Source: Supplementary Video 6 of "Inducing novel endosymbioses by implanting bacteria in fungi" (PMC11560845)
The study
The authors use a hollow, pressurised microscope probe (FluidFM) to inject bacteria directly into germlings (young growing hyphae) of the fungus Rhizopus microsporus, then follow both partners by live microscopy. Before injection the fungal wall is softened with enzymes in an osmoprotective solution; afterwards the germling is moved, still attached to the probe, into recovery medium.

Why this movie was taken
It follows E. coli, a bacterium that is not a natural endosymbiont, in R. microsporus strain NH, which naturally carries no endosymbionts. Grey is bright-field. Yellow is GFP made by the E. coli (a projection of a z-stack or a single section). Blue is calcofluor white, which stains fungal cell wall components. The large dark shape in the first frame is the FluidFM probe. The movie is a montage of z-stacks and time-lapse clips, so view, contrast and channels shown can change between clips; no blue or yellow is visible in the last frame. Time after injection is given as hh:mm:ss according to the caption; the frame interval is not stated. Scale bar 10 µm in the first and last frames.

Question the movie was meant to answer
What happens to the injected bacteria and to the fungus over time after injection?

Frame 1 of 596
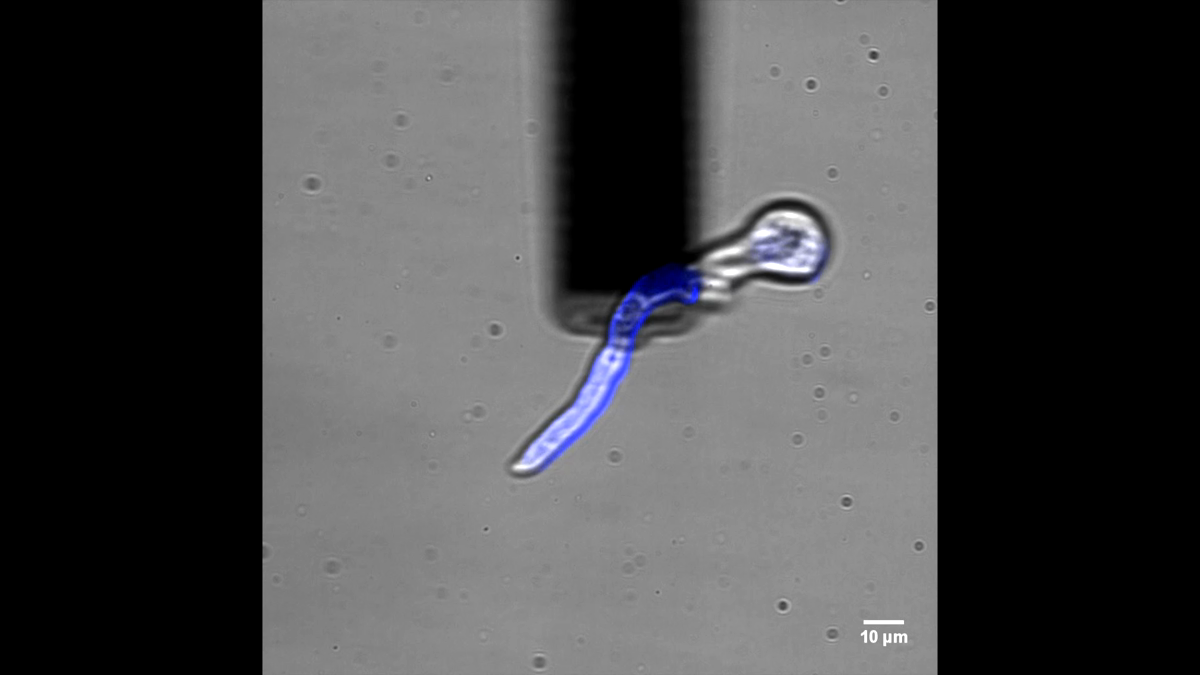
The system is a single Rhizopus microsporus germling: a swollen spore, roughly 20 µm across, that has sent out a germ tube running under the probe and ending in a tapered tip. In related fungi, young hyphae have few or no septa, so nuclei and organelles share one streaming cytoplasm. Turgor drives growth at the apex, where vesicles deliver new membrane and wall material. The chitin-rich wall holds that pressure, which is why it was softened before the probe was used to breach it.

Some strains of this species naturally house Mycetohabitans bacteria, but strain NH has none. The experiment asks whether this cytoplasm tolerates, confines or kills E. coli, and whether the bacteria multiply at the fungus's expense.

At present the germling is intact in outline and in contact with, or just beneath, the probe. Calcofluor marks the wall along much of the tube, while the spore and the extreme tip label weakly; wall composition, enzyme treatment or focal plane could each explain that. The tube keeps its shape with no obvious spill of cytoplasm, so it has probably not lost its contents. No GFP is visible, so this frame does not show whether bacteria are already inside, and a still image cannot tell us whether the tip is growing.

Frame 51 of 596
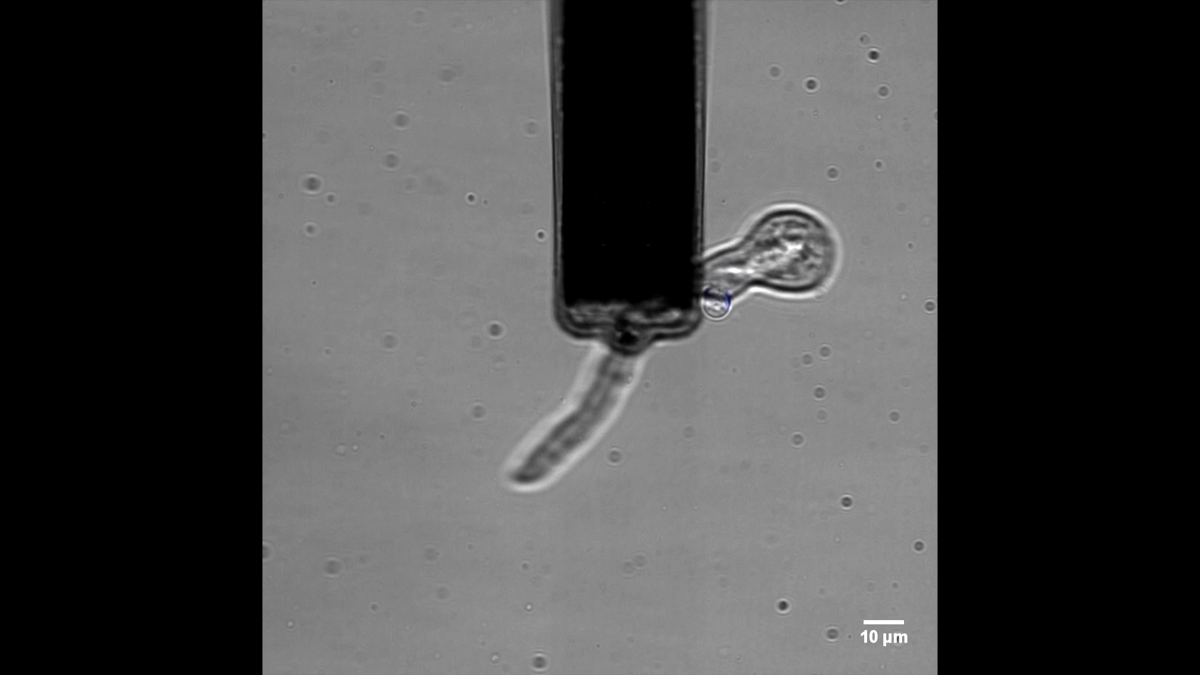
The germling is probably unchanged here: this looks like one pass of focus through a tilted cell, so the fading calcofluor signal is not wall loss. Wall staining sharpens along the germ tube first, then around the swollen spore, and finally only on a small body beside its neck, while the outline and tip stay in place. This corrects my first note: the spore's weak labelling was largely a matter of focal plane, and its wall does stain.

In focus, both spore and tube are filled with granular cytoplasm, probably packed with organelles and small vacuoles, which argues against major leakage from the softened wall. The small body, about 7 µm across, carries calcofluor at its edge, so it is more likely an attached ungerminated spore or a short walled outgrowth than a naked bleb of cytoplasm.

No GFP is evident within the fungus. A brief, tiny speck over the probe could be a bacterium in its channel, or noise, so whether E. coli has entered the fungus remains open.

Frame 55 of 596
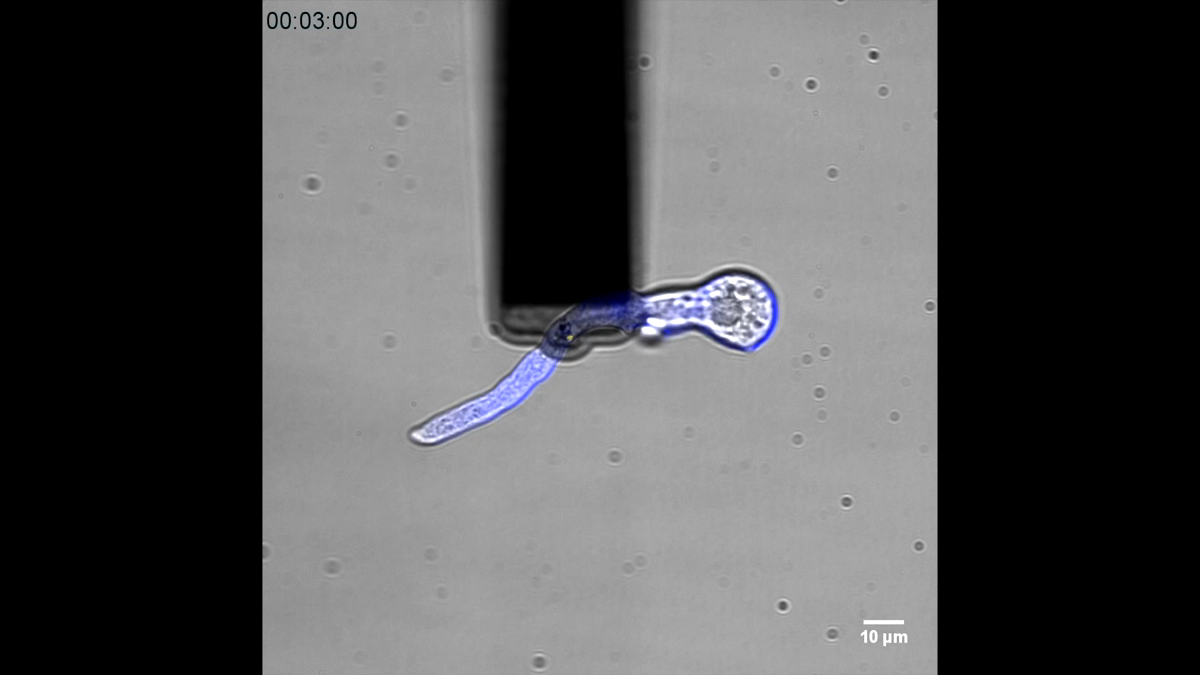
Three minutes after injection, by the movie's clock, the germling has probably received E. coli: a GFP spot of only one or two micrometres, about the size of one or a few cells, lies at the bend of the germ tube under the probe's tip. This is the first convincing bacterial signal, though the probe overlaps it here, so a bacterium still in the aperture cannot be excluded. GFP has not spread along the tube or into the spore, so if the bacteria are inside, they remain near the entry site, perhaps held by crowded cytoplasm or a local wound plug.

The fungus appears to have survived the puncture so far. Calcofluor outlines a continuous wall, the granular contents fill the tube to its tip, and no cytoplasm spills out, so membrane and wall have probably resealed around the probe. The germling has shifted and tilted together with the probe in this new clip, and the tube is not clearly longer, so tip growth remains unproven.

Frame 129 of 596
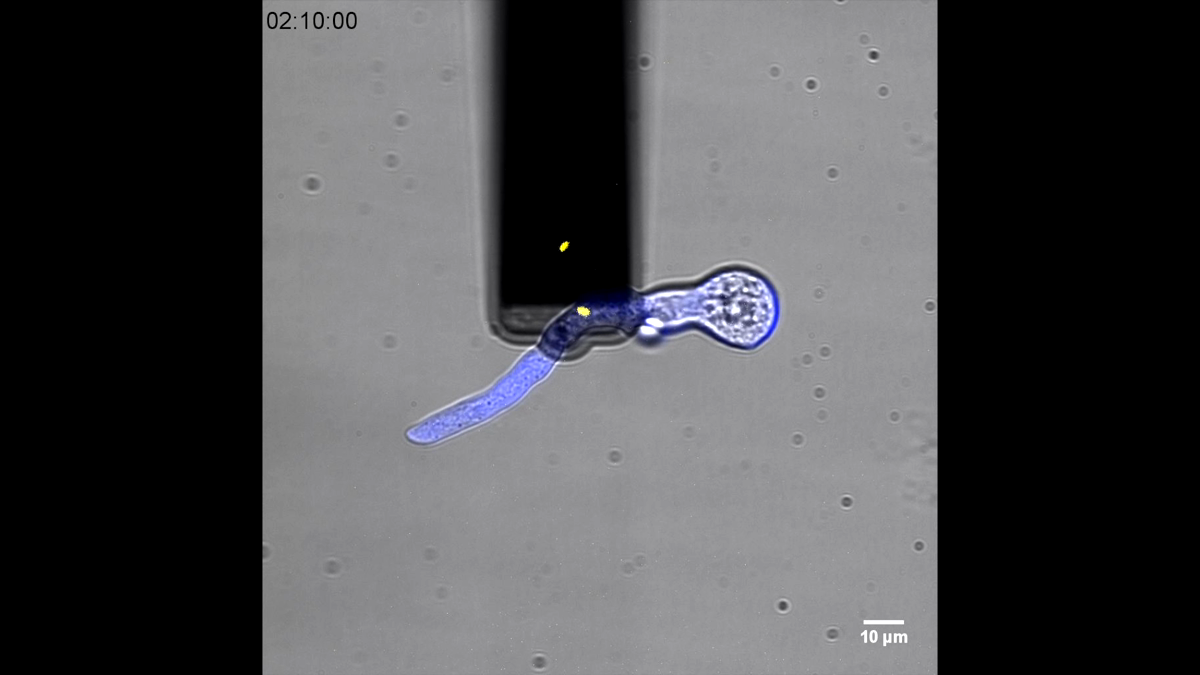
The E. coli signal is now probably inside the fungus, where the cytoplasm carries it both ways along the tube. Between 7 and 35 minutes the GFP spot leaves the bend and drifts roughly 8 µm toward the spore, pausing and slipping back on the way. It then returns about 5 µm toward the bend by 1 h 05 min and stays within about 1 µm. It is therefore neither trapped in the probe's aperture nor held by a plug, as I suggested earlier. Reversing drift suits weak, fluctuating streaming, with the cell later caught among organelles.

The spot brightens abruptly at 40 minutes, and so does a second, stationary spot over the probe, probably a bacterium in its channel. That shared jump is an imaging change, not growth. Afterwards both spots lengthen slowly, the injected one from about 2.6 to 3.3 µm by 2 h 10 min and the other almost as much, so both may be growing, but multiplication is unproven.

The germling keeps its outline, and its granular contents rearrange, most clearly in the spore, though focus may contribute. Its tip advances by 1 µm at most, so growth has virtually stalled, perhaps from wall digestion, puncture or the attached probe rather than the bacteria.

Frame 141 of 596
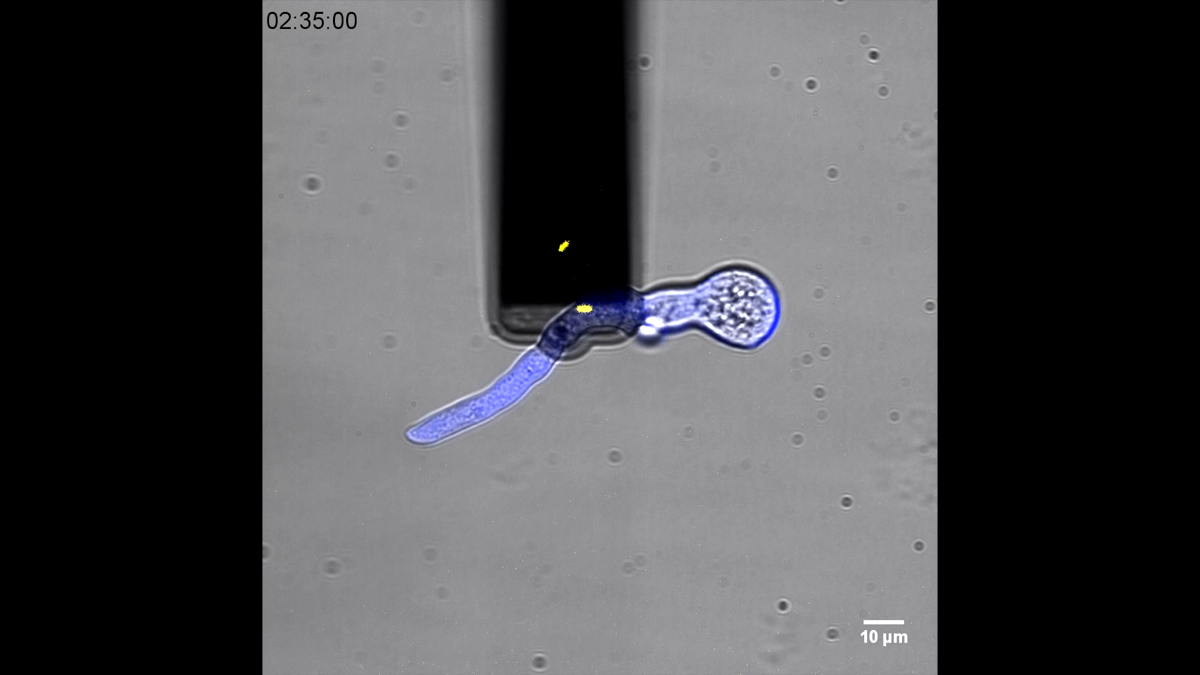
The E. coli inside the germ tube is now held in place, and is probably lengthening slowly. Over 25 minutes the GFP spot shifts by less than 1 µm but turns from slanted to lying along the tube, and its length goes from about 3 to 4 µm while it becomes slimmer. That shape suits a single rod growing toward division, or two daughters end to end, although a tilted rod settling flat would look much the same. The bacterium presumed to be in the probe changes less, which slightly favours real growth over imaging gain, but no separation into two cells is seen.

The fungus still looks alive: the granules and probable vacuoles in the spore are rearranged every five minutes, so its cytoplasm remains mobile. Yet the bacterium is not carried along, so bulk streaming at the bend is weak or the cell is wedged among organelles. The tip does not advance, and the outline shows no swelling or collapse. The germling is therefore tolerating the bacterium without resuming growth.

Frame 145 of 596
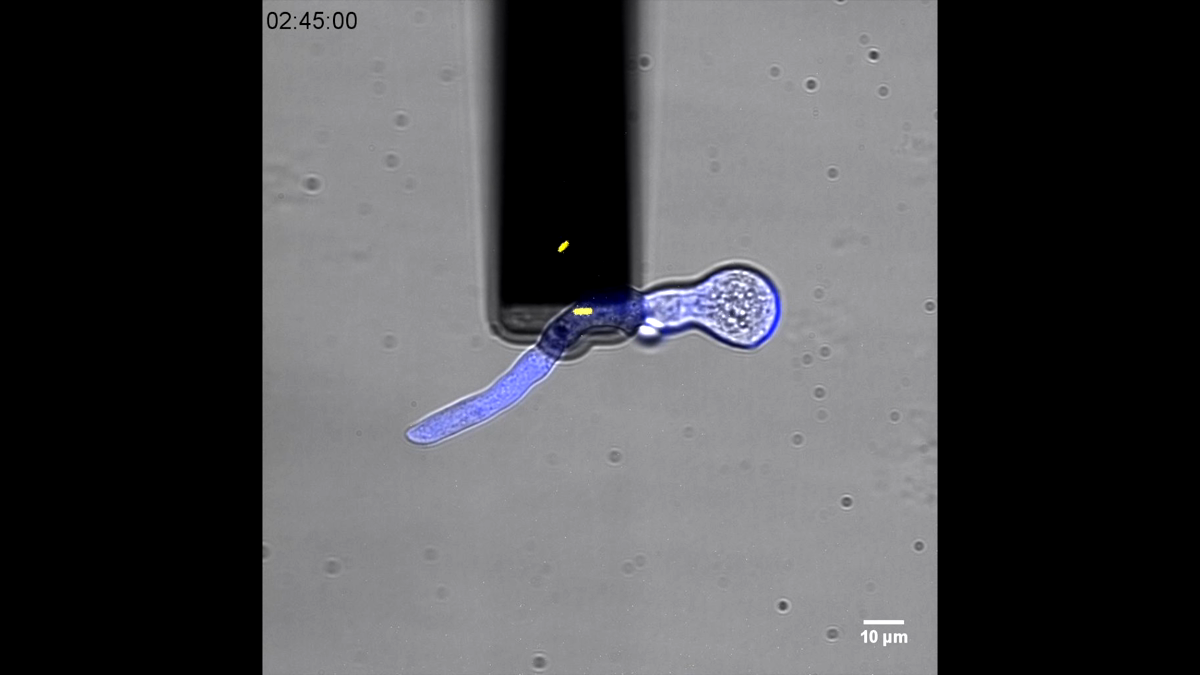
The E. coli in the germ tube is probably still elongating without having divided. Over these ten minutes its GFP signal lengthens from about 4 to 5 µm while lying along the tube, with no gap or constriction to mark two daughters. The bacterium presumed to be in the probe also looks slimmer but hardly longer, so the slimming I described earlier is at least partly focus or signal threshold, while the lengthening is better explained by growth. GFP and calcofluor are both missing at 2 h 40 min, so that is a skipped channel rather than bacterial death.

The bacterium drifts sideways by less than 1 µm, which suits a cell jostled among organelles rather than carried by streaming. The spore's granules and probable vacuoles keep rearranging, so the cytoplasm probably remains active, yet the hyphal tip does not advance. By 2 h 45 min a faint transverse line, weakly calcofluor-positive, crosses the neck beside the spore. It could be the start of a cross-wall, though one faint line could also be an edge of the contents. One bacterium is not visibly harming the fungus, and growth stays arrested.

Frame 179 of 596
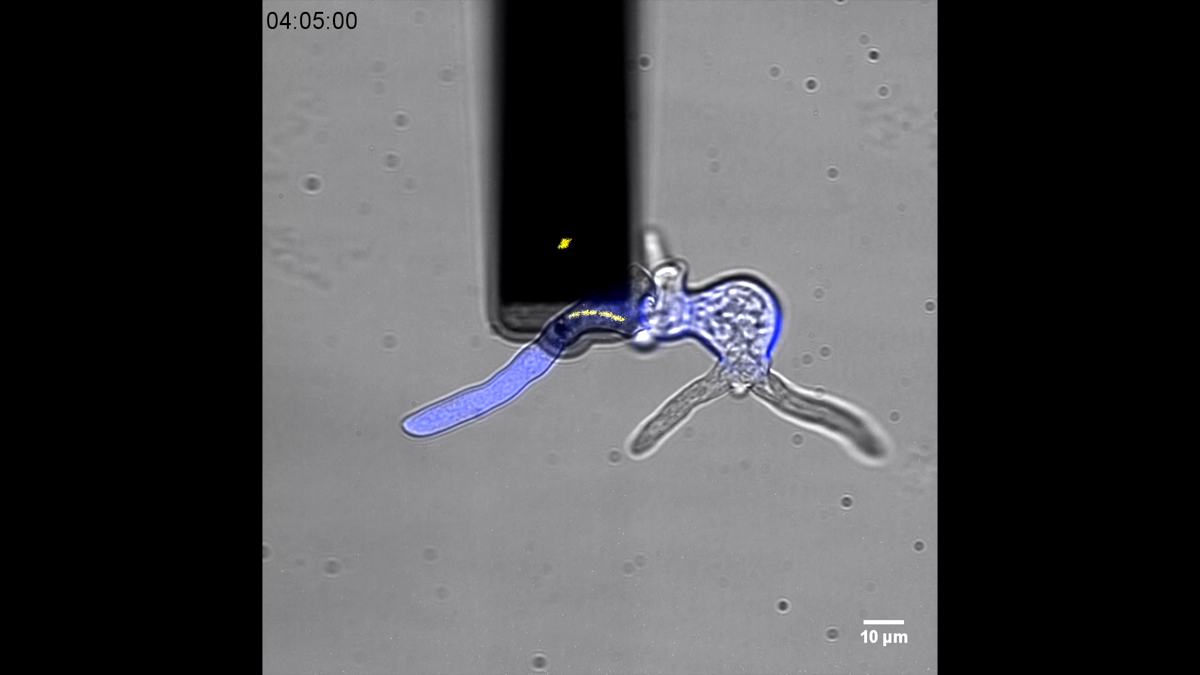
The fungus has resumed growth from new sites, and before doing so it has apparently partitioned itself. From about 02:55 a calcofluor band strengthens across the boundary between old tube and neck, rising from roughly 1.7 to 2.9 times the neck's signal by 03:40, and a fainter band crosses the neck beside the spore. These are probably septa; Rhizopus stolonifer also places a septum after apical injury (PMC7138781). The bands take up dye while young hyphae barely label, so dye is still present.

The spore bulges by 03:40 and forks into two hyphae, about 30 and 40 µm long by 04:05. A third outgrowth leaves the neck between the two bands. A fourth appears as a dome on the old tube, on the bacterial side of its band. Each compartment thus starts its own tip. The spore's contents turn coarse, probably as vacuoles enlarge.

E. coli is clearly growing: its signal lengthens steadily from about 5 to 14 µm, doubling roughly every 50 minutes. Faint breaks suggest a chain, though a filament remains possible. The bacterium in the probe also lengthens, to about 5 µm by 03:25, then looks like two cells side by side, so E. coli grows outside the fungus too.

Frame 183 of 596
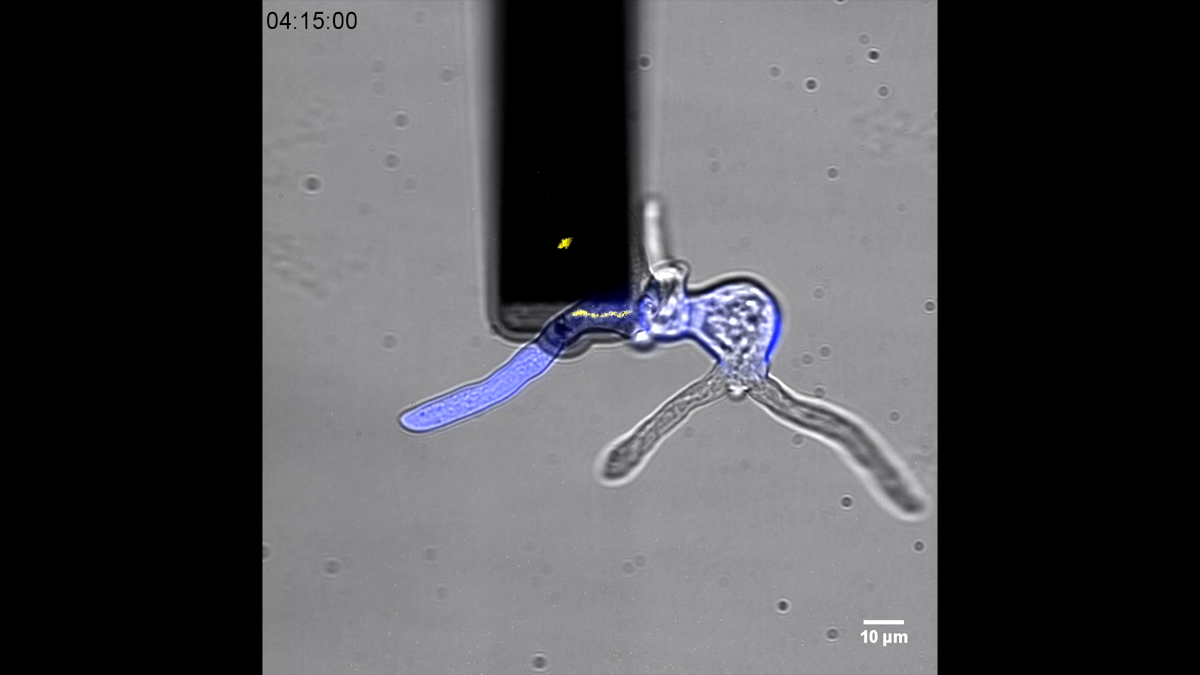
The germling is now putting its growth into several polarised tips. In ten minutes one spore hypha advances about 17 µm, its partner about 10 µm and the neck outgrowth about 8 µm, with no clear pause in any of them. The dome on the old tube has also become a faint outline running along the probe's edge, probably a fourth hypha, though the probe hides most of it. In other fungi, such tips are fed by vesicles moving along the cytoskeleton and by bulk flow from older cytoplasm. The spore probably serves as that reservoir for its own two hyphae: its coarse contents keep rearranging, and oval bodies, probably vacuoles, are visible in the slower one. If the neck bands are complete septa, the neck and old tube must feed their own tips. The original tip stays stalled.

The E. coli line lengthens only slightly, from about 14 to 15 µm, which is compatible with the earlier growth rate but too little to confirm it. The whole line shifts 1 to 2 µm toward the neck and changes from a smooth arc to a kinked line. Flow into the tube's own new outgrowth could be pulling it, and the kinks would suit a chain bending at its joints, although a flexible filament could also buckle. No GFP passes the neck band, so the visible new hyphae still appear free of bacteria.

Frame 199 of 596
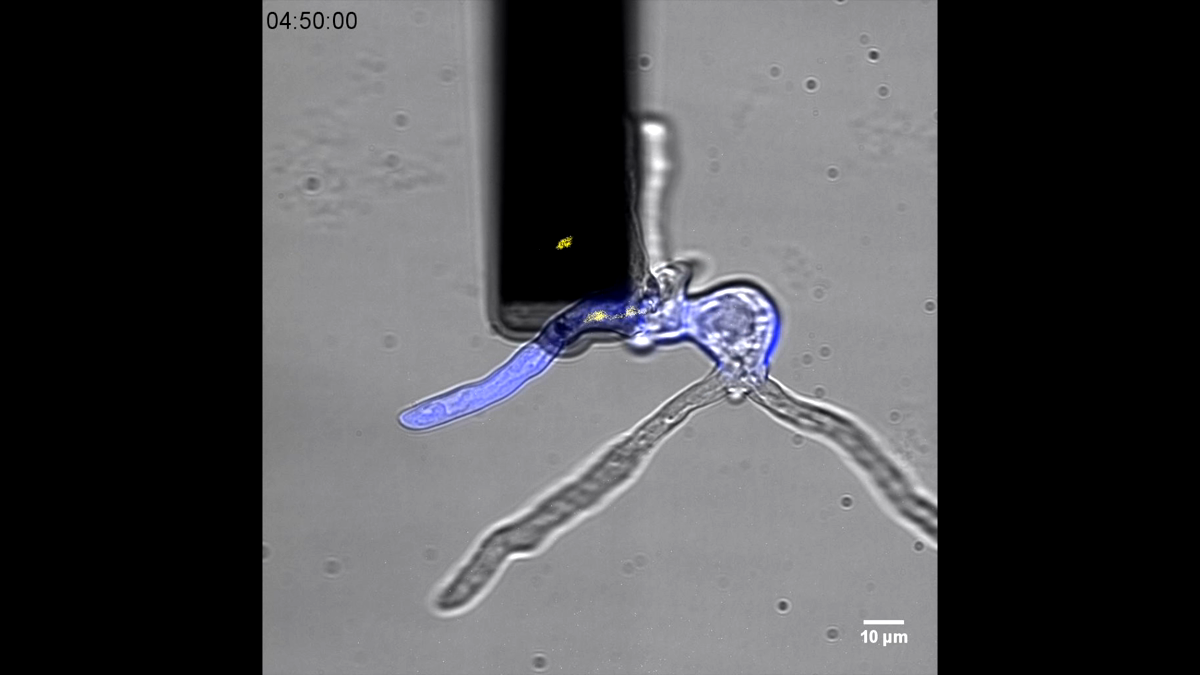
The E. coli are now probably a multicellular chain that is folding and breaking up, rather than a single long filament. The GFP line kinks, forks briefly at 4 h 40 min, then becomes two thicker clusters joined by fainter signal. A fork suits cells slipping alongside one another, although a folded filament could look similar. End-to-end length no longer increases, so it no longer measures growth, and continued multiplication is likely but unproven. The line has crept about 4 µm toward the neck and stops at the calcofluor band, with no clear GFP beyond it.

The fungus is growing vigorously. One spore hypha extends about 50 µm in 35 minutes, speeding up from roughly 1.2 to 1.6 µm per minute and bending late on, while its partner leaves the field. The neck hypha adds about 19 µm. The old tube's own hypha now runs up the probe's edge beside it and overtakes it by about 4 h 25 min, so the bacterial compartment also supports rapid growth. Vacuole-like outlines appear in the stalled tube, suggesting that its cytoplasm is draining, probably into this hypha and perhaps drawing the bacteria along. The spore's coarse contents give way to a rounded body about 12 µm wide, probably a merged vacuole.

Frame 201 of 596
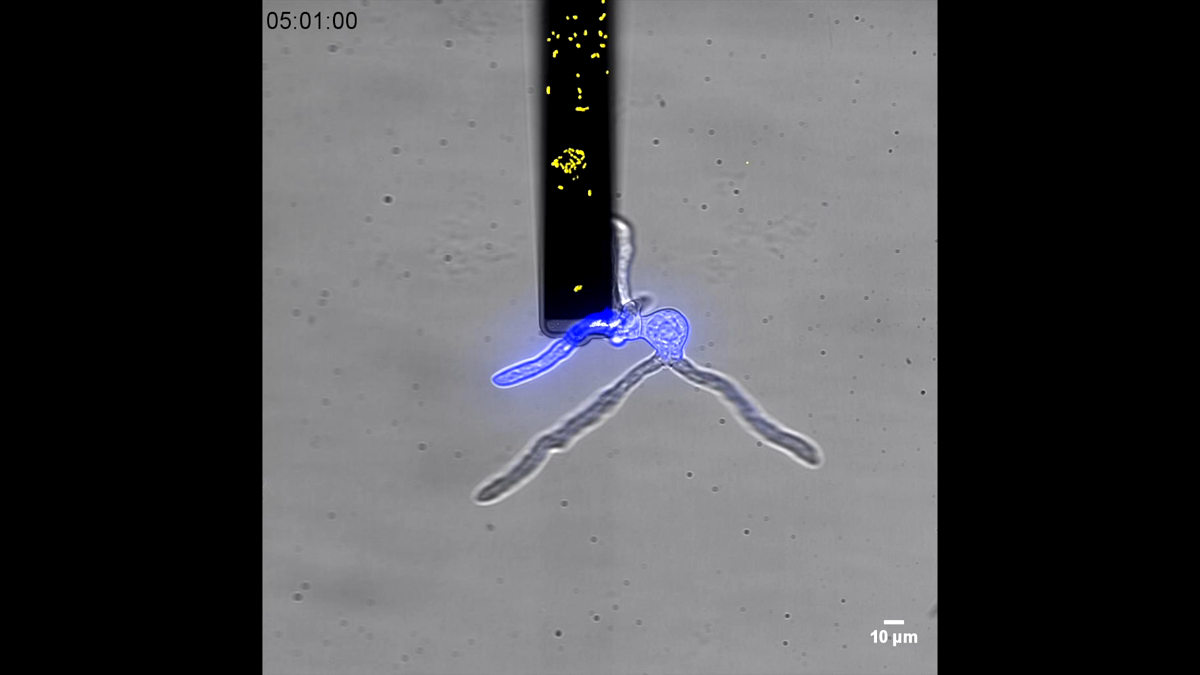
The germling is still growing fast, and the wider view supports the idea that its spore and neck hyphae are free of E. coli. One spore hypha adds about 20 µm in 11 minutes, nearly 2 µm per minute, so the earlier speeding-up has held. Its partner, back in view to its tip, is roughly 85 µm long, while the neck hypha extends more slowly. None shows GFP along its length, though a dim or out-of-focus cell could be missed. The hypha from the old tube can be followed only as a faint calcofluor outline just inside the probe's edge; no GFP has clearly entered it. Calcofluor remains concentrated on the old spore and tube.

In the old tube, the bacterial signal still spans only about 16 µm but now looks like several short pieces, favouring divided cells over one filament; strong overlap with calcofluor prevents counting. Dozens of separate E. coli lie inside the probe, confirming it as the bacterial reservoir. Whether they were all loaded or partly multiplied there is unknown, since most were previously outside the field.

The spore looks granular again, so the large merged vacuole I proposed may have been partly a focus effect.

